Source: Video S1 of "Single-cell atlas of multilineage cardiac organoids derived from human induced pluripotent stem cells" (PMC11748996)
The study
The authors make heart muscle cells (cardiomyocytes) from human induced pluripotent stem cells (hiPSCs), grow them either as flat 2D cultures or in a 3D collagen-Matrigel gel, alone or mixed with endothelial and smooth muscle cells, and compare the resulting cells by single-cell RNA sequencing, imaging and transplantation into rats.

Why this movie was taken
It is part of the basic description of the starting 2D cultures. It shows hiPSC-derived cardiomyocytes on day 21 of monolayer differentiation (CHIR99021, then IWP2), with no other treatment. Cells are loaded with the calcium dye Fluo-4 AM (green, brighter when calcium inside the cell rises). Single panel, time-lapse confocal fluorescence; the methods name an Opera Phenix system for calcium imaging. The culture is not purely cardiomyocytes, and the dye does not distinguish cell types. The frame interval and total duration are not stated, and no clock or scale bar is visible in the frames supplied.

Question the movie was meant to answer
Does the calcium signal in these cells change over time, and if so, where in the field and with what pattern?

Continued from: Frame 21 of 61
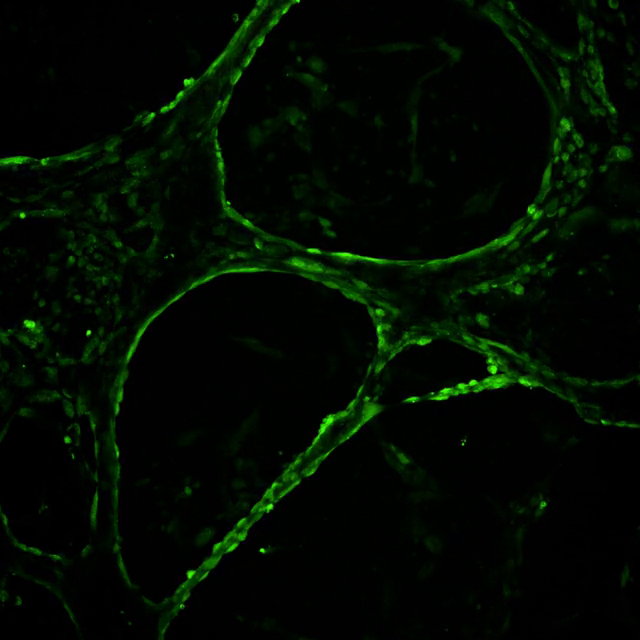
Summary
Day-21 hiPSC-derived cardiomyocytes form a network of cords whose calcium cycles repeatedly without treatment, suggesting self-pacing. Fluo-4 rises through frame 5, is falling at 6 and near rest by 7; it is high again at 12 and 19 and near rest at 13 and 20-21. Over all 61 frames there are eight such rises, with maxima at 5, 12, 19, 26, 34, 41, 49 and 58, about every 7.5 frames, but no clock converts this to seconds.

Cords, junctions and several outlying strands cycle together, most simply because gap junctions spread an action potential that triggers calcium entry and sarcoplasmic reticulum release; SERCA and the exchanger then clear it. The left junction's gaps widen slightly, and the right wall of the upper opening is drawn inward, once per cycle, consistent with contraction, while the cords barely move. Most upper-opening cells do not follow the cycle, so they are probably non-myocytes or uncoupled; those nearest the left cord vary weakly. Voltage, coupling and cell identity were not measured.

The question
Yes, the calcium signal changes over time, and the movie shows this clearly. The cycle covers the cords, both junctions, the sheet-like cells and outlying strands, while cells in the middle of the upper opening stay nearly flat, which argues against an illumination change. The pattern is repetitive and nearly synchronous, with a left-right difference each time the signal falls (frames 6, 13, 20, 27, 42, 50 and 59).

The movie answers the timing only partly. Sparse sampling probably hides beats and reverses the apparent transient, so beat rate, true rise and decay times, and direction of spread remain unknown. Saturation hides peak amplitude in the brightest cords.

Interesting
First, calcium climbs gradually and falls abruptly, the reverse of a usual cardiac transient. Three signs favour a regular beat sampled slightly earlier each time. The signal above rest roughly doubles per frame until near the top, like an exponential decay read backwards. During the falls, nuclei are about 10-20% dimmer than at matched cytoplasmic brightness during the climbs, whereas nuclear calcium normally rises and falls more slowly (PMC6466844). The right-hand tissue is most displaced about a frame before the calcium maximum, whereas in stem-cell-derived cardiomyocytes contraction starts after calcium begins to rise (PMC5754453). My confidence is fairly high. Imaging the same field at 50-100 frames per second would decide.

Second, the left junction keeps more calcium signal than the right side in every clearly intermediate fall. If sampling runs backwards, excitation reaches the left first; played forward, the left clears more slowly. The difference is well repeated and the first reading fits the evidence above, but the pacemaker is not located. Fast activation mapping, local pacing and partial gap-junction block could separate these.

Third, one small branched cell in the upper opening, flat for about 54 frames, brightens about fourfold from frame 55 to 58 and stays bright after the cords fall, so it raises its calcium independently of the beat. It may be a non-myocyte or a stressed cell; I saw it once. Longer recording, with later troponin T and vimentin staining, would test its identity.

